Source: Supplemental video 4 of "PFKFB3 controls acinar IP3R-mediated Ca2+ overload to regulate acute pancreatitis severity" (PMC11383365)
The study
The authors use mouse models of acute pancreatitis, including one induced by palmitoleic acid (POA) plus ethanol, to test what the glycolysis regulator PFKFB3 does in pancreatic acinar cells, using knockout mice and the PFKFB3 kinase inhibitor KAN0438757.

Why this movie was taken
It is one of six in vivo two-photon movies of mouse pancreas. The calcium probe Fluo-4 (green, brighter when free calcium rises) was infused backwards through the main pancreatic duct 20 min before induction; POA (10 µL, 300 mM) or its ethyl ester POAEE (10 µL, 50 mM) was then injected locally for 20 s. The set compares control (DMSO), inhibitor-treated and pancreas-specific Pfkfb3 knockout mice. The caption does not give the condition; from file order this is probably POAEE in a control mouse, but this is unsure. Single panel, one channel. Acquisition was 2 frames/s; the interval in this 40-frame file and the moment of injection are not stated. No clock or scale bar is visible in the supplied frames.

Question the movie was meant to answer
Does the Fluo-4 signal in pancreatic tissue change over the recording after the stimulus, and if so where and how?

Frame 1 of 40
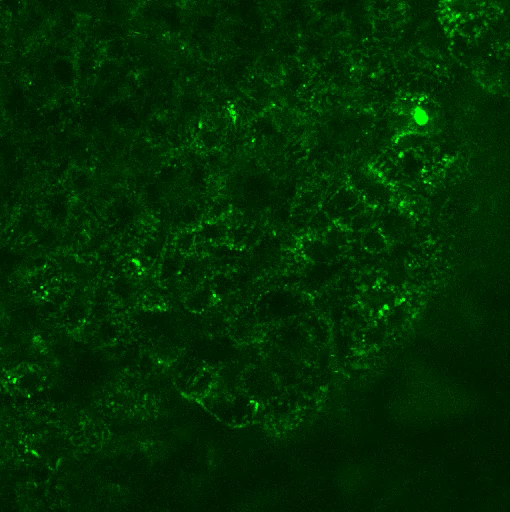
The exocrine pancreas here is a lobule of acini, clusters of polarised acinar cells that make digestive enzymes and store them in apical zymogen granules facing a small duct lumen. In a healthy acinar cell, acetylcholine or CCK triggers brief, repeated calcium release that starts mainly at the apical pole and drives exocytosis, after which ATP-dependent pumps (SERCA, PMCA) bring calcium back down; stronger stimulation turns the apical signal into waves, also in vivo (PMC10952723). In isolated rat acinar cells, POA causes a large irreversible calcium rise, ATP loss and PMCA inhibition, while its ethyl ester causes a smaller irreversible rise without slowing the pump (PMC4156068). PFKFB3 promotes glycolysis by making fructose-2,6-bisphosphate; the study asks how it affects this calcium handling.

Most of the tissue now looks calcium-quiet: Fluo-4 is dim and granular through the lobule, with dark rounded areas that are probably nuclei, and no acinus is uniformly bright. The scattered bright puncta could be dye trapped in organelles or local calcium, which one frame cannot separate. One compact, intensely bright body near the lobule's edge is narrower than a nucleus and sits inside a faintly brighter cell, so it is probably a compartment of a stressed or dye-loaded cell, or dye held in a lumen, and not a whole cell. Because the injection time is unknown, this is a starting state and not a proven pre-stimulus baseline, and uneven ductal loading limits comparison between regions.

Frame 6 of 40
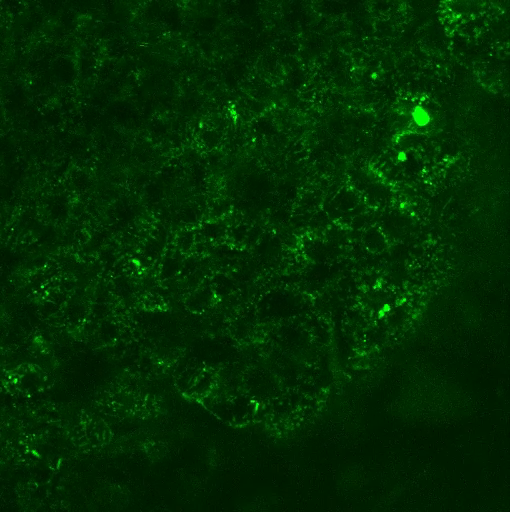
A few small sites along the lobule's outer margin are gaining Fluo-4 signal, while the acini as a whole stay calcium-quiet. A spot beside the already bright body brightens and enlarges step by step, a pair of spots farther along the margin and another deeper in the lobule do the same, and the bright body itself swells slightly. None fades back, so this does not look like a brief secretory calcium spike, and no wave spreads into neighbouring cytoplasm.

The sites are smaller than an acinar cell, so calcium is probably rising in a confined compartment, such as an apical pole, a vacuole or a bleb; dye collecting in a lumen would look similar. The steady surrounding texture argues against a large focus shift, though small drift could contribute. These puncta are therefore not all static trapped dye. Whether this is an early response to the stimulus is unknown without the injection time.

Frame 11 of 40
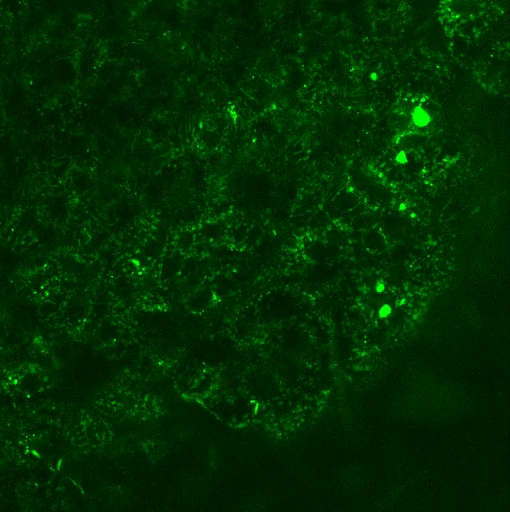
The focal Fluo-4 sites near the lobule's margin keep building into compact, rounded bodies, while the acini around them show no clear tissue-wide calcium rise. Two adjoining spots touch by frame 8, fuse by frame 9 and round up into one smooth body by frames 10–11, and a granular patch beside them condenses into a round bright spot by frame 10. The spot next to the large bright body also grows, and that body enlarges slightly.

Rounding and merging point to compartments filling or fusing more than to calcium diffusing through open cytoplasm. In other work, pancreatitis inducers make acinar cells over-fuse their granules and internalise the result as giant endocytic vacuoles, which carry in small tracers from the surrounding fluid and can fuse with other post-exocytic compartments (PMC6023832). Dye infused through the duct could probably enter such vacuoles; swelling blebs or distending lumens would also fit. Injected lipid droplets that take up dye and coalesce are another possibility, so brightness here cannot be read simply as cytosolic calcium. The persistence without recovery supports the earlier view that this is not ordinary secretory spiking, and the lack of spread suggests that any injury is still local.

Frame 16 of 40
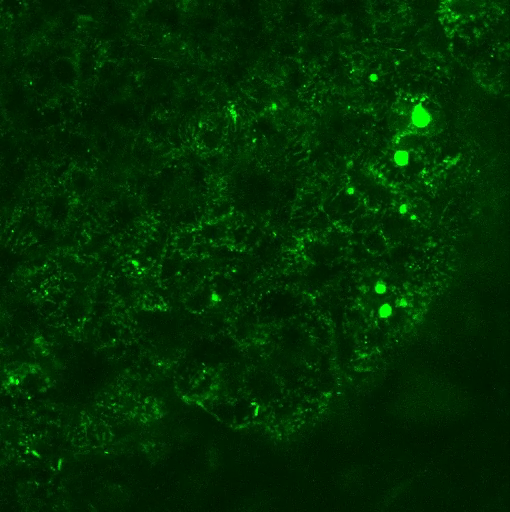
The acini are recruiting more focal Fluo-4 sites, now also deeper in the lobule, while their general cytoplasmic signal stays low. The body below the largest one swells from an angular patch into a nearly round one, mostly by frame 14, and roughly doubles in area. Inward from it, a faint point where thin bright cell outlines appear to meet becomes a compact spot over the same frames. Another patch farther inside condenses and brightens by frame 16, and the two rounded bodies lower on the margin also grow, the smaller one nearly doubling. The sites progress at different rates and no travelling calcium wave is seen.

An angular start, and one site at an apparent cell junction, suggest a space squeezed between acinar cells, perhaps a lumen or apical cleft, filling under pressure or receiving a bleb. This slightly weakens the lipid-droplet idea, but large vacuoles remain possible. The brightest bodies look saturated, so part of their apparent growth may be rising brightness. None has recovered, which fits sustained local stress or dye accumulation better than secretory spiking.

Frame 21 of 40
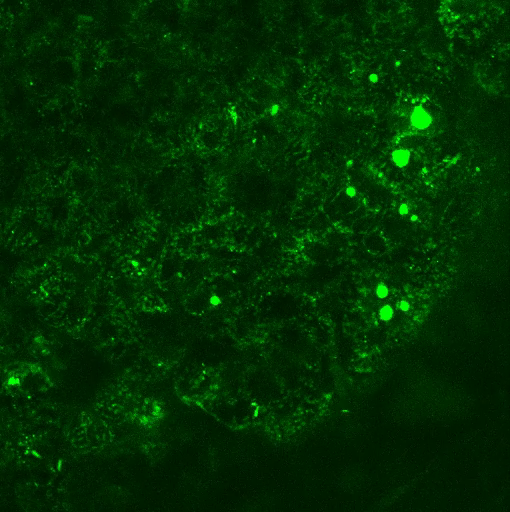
The acini keep feeding the same confined compartments, and sites deeper in the lobule now catch up with those at the margin. An irregular deep patch rounds into a compact body by about frame 19, the spot at the cell junction grows, and the faint patch beside the marginal pair becomes a third distinct body. The three stay separate, so proximity alone does not make them fuse.

The body below the largest one broadens and looks blunt-sided again rather than round. Such an outline suggests neighbouring cells constrain it, modestly favouring a lumen or intercellular space over a free lipid droplet, though a vacuole crowded inside a cell could look similar.

In an acinus far from this margin, a granular patch brightens from about frames 16–19 and by frame 21 holds a few small discrete spots, so compartments are starting there too. In a cell near that acinus, two puncta beside a dark, probably nuclear, area enlarge until they touch. Around the established bodies the host cells' cytoplasm is now about 25–35% brighter than at the start, while remote tissue has hardly changed. This could be an early calcium rise in the affected cells, or glow from the saturated bodies. No established body fades, so accumulation still outpaces any clearance.

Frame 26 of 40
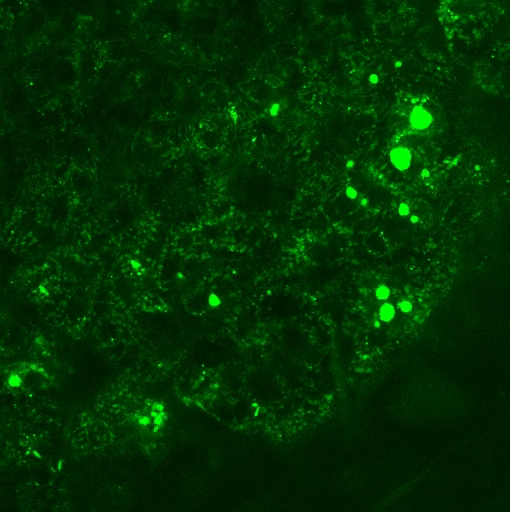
The acini are still adding confined Fluo-4-rich compartments, and those in the acinus well away from the first margin now mature. The granular patch there sorts into a cluster of discrete bright bodies, clearest from frame 24. Several small bodies packed together would suit vacuoles forming near an apical pole, though branches of one lumen cut in cross-section could look the same. In the cell near it, the two touching puncta become one round body by about frame 24.

Near the cell-junction spot, two small neighbours sharpen into a short row that roughly follows a cell border, which favours intercellular clefts or border blebs at that site. A small fourth body appears beside the marginal trio. The body below the largest one swells to nearly match it and rounds again, as if filling against its neighbours. Both mechanisms may therefore operate.

No body clears. Cytoplasm next to the bodies keeps brightening, by roughly 40–80% over the start in the host cells, while remote tissue stays level. A calcium rise limited to affected cells would fit, but out-of-focus light from the saturated bodies could add to it, so cell-wide overload is possible and not shown.

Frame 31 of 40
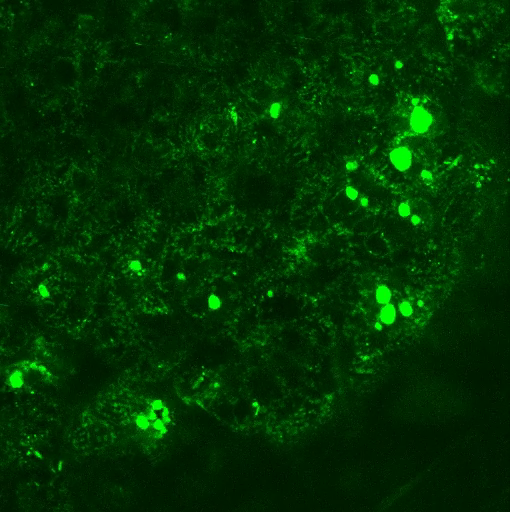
The acini now expand mainly their younger compartments: the cluster in the distant acinus roughly doubles in area, while the largest body gains about a fifth and its neighbour very little. Part of that difference may be saturation. The clustered bodies sharpen into a ring around a small dark core, clear by frame 29. That core looks too small for a nucleus, so these could be apical vacuoles from neighbouring cells around an unfilled lumen, although connected canaliculi cut in cross-section remain possible.

Farther inside, a ragged patch condenses into a body around frame 29. Several puncta join a lone one near the outer margin by frame 28, another small body appears beside the marginal group, and a densely granular cell in the adjoining tissue forms its own body at its tip from frame 29. Recruitment therefore continues at scattered sites.

In the cell with the large body beside a dark, probably nuclear, area, an arc of granular signal curving round that area strengthens and begins to bead, which looks more like compartments filling than an even cytoplasmic rise. Yet the dim signal between bodies also climbs in host cells, to about 1.5–2 times its start, while remote tissue stays level. This leaves room for a cell-limited calcium rise, with glow from the bodies as the alternative. No established body clears.

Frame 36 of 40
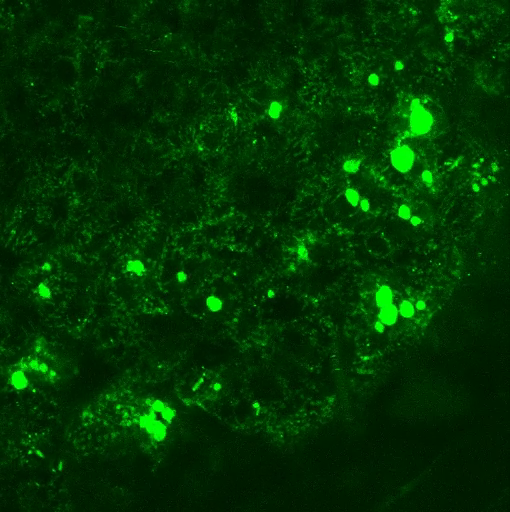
The acini now pack their Fluo-4-rich compartments so closely that some become confluent. In the distant acinus, the bodies ringing the dark core swell, and those on one side join into a single mass by frame 36, narrowing the core. This would suit crowded vacuoles fusing or connected canaliculi distending, though saturated neighbours can look joined when they only touch. Similarly, the small body above the largest one now abuts it, and two of the marginal group touch but keep a waist between them. The two largest bodies both grow again by about a quarter, so they were not full.

The arc beside the dark, probably nuclear, area resolves into a distinct row of round beads by about frame 34, which supports filling compartments there. Mid-lobule, a ragged patch also gains a compact centre.

In the distant acinus, granular signal strengthens through its cell bodies from about frame 34, away from the cluster. This may be organelle or cytoplasmic calcium rising, or new small vacuoles. Cells that contain bodies also look hazier between them, now roughly twice their starting signal, whereas remote tissue is unchanged and the mid-lobule only slightly brighter. No established body clears.

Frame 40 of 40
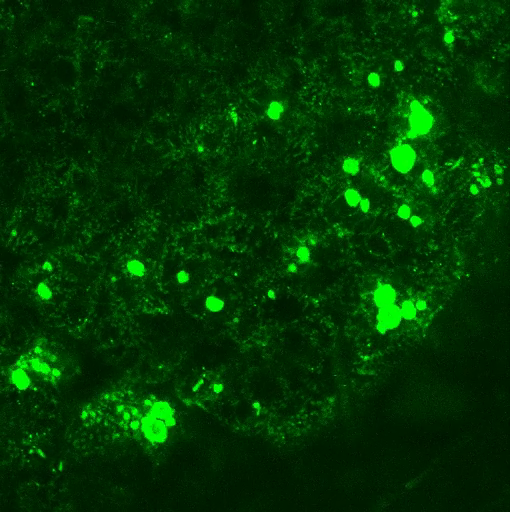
The acini end the movie still accumulating Fluo-4 signal in confined compartments. In the distant acinus, the granular signal in the cell bodies resolves into many separate round bodies from about frame 38, which favours new vacuoles; the signal between them also rises, so a calcium increase in those cells is not excluded. The bodies ringing its dark core swell until the core is nearly closed, either squeezed shut or filling. One of them rounds up with a dimmer centre by frame 38, suggesting a vacuole whose rim holds more dye or calcium than its interior, though bodies fused around a trapped gap could look similar.

Elsewhere, the mid-lobule patch condenses into a compact body, the beads in the arc begin to join, and the lowest marginal body becomes continuous with its larger neighbour. The two largest bodies now slightly exceed a nucleus in width.

Over the recording, Fluo-4 rises in asynchronous focal sites and more weakly in the cells that contain them, to about 2–3 times their starting cytoplasmic signal, without a travelling wave or visible recovery. Remote tissue does not brighten. That fits sustained acinar stress with vacuolation, probably toxin-driven, and perhaps cell-limited calcium overload, but dye accumulation, glow from saturated bodies, unknown injection time and uncertain condition prevent attribution to POAEE or PFKFB3.

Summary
Acinar cells normally release calcium in brief, mainly apical pulses that drive enzyme secretion, then pump it back down. In other work, POA turns this into sustained overload with ATP loss and pump failure, and its ethyl ester causes a smaller lasting rise (PMC4156068). Here the lobule starts calcium-quiet, with dim granular Fluo-4 and one intensely bright body (frame 1). By frames 6–11, small sites near the margin brighten and condense into rounded bodies. By frame 21, deeper sites have joined. Around frames 24–31, an acinus far from the first margin forms a cluster ringing a dark core. By frames 36–40, neighbouring bodies become confluent and many small round bodies appear in that acinus's cell bodies. The largest body more than triples in area, to slightly wider than a nucleus, and is still growing at the end. From about frames 14–18, the cytoplasm of cells that hold bodies also brightens gradually, while remote tissue stays level. No established body clears, and no wave crosses the tissue. The pattern fits stressed acinar cells forming vacuoles, or lumens and intercellular clefts filling with dye; both may occur. Real times are unknown because the frame interval is not given.

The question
Yes, Fluo-4 signal rises during the recording, focally and persistently. Comparing frames 1, 11, 21, 31 and 40 shows one intense body becoming many, first along one margin, then deeper and in a distant acinus; the saturated area grows about 25-fold, yet covers only about 1.5% of the field. Host-cell cytoplasm ends at about 2–3 times its starting signal, partly perhaps glow from the bodies. The other movies of the set help: three also fill with such bodies, whereas one of similar acinar tissue (Supplemental video 6) shows none, so loading and imaging do not inevitably produce them. The movie clearly answers whether and where the signal changes, but only partly how. Calcium increase, dye accumulation and compartment filling cannot be separated with one non-ratiometric dye, and saturation hides the size of the rise. The injection time and condition are uncertain, so the movie alone cannot show that the stimulus caused the change, or that PFKFB3 affects it.

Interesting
First, several bodies grow where a faint punctum, patch or cell junction was already visible, suggesting predisposed sites such as apical poles or canaliculi. I am moderately sure of the location and unsure of the structure. In isolated acinar cells, endocytic vacuoles reach about 12 µm and take in small extracellular tracers (PMC7469629), so duct-infused dye could label them. A membrane or ZO-1 reporter, with extracellular dextran, would separate lumens, clefts and vacuoles.

Second, neighbouring acini respond very differently: by frame 40 the distant acinus is crowded with bodies, while the one beside it has few. Toxin exposure, dye loading or metabolic state could differ. The contrast is clear, its cause unknown. A co-injected tracer and an ATP sensor would help.

Third, the diffuse brightening seems to follow cell boundaries: around the largest body it fills one cell-sized area and drops sharply at its edge. Calcium overload confined to affected cells, or dye leaking from ruptured vacuoles, which occurs in isolated cells (PMC6023832), could explain it; scattered light could contribute, so confidence is moderate. A genetically encoded calcium sensor with a calcium-insensitive reference dye would test it.

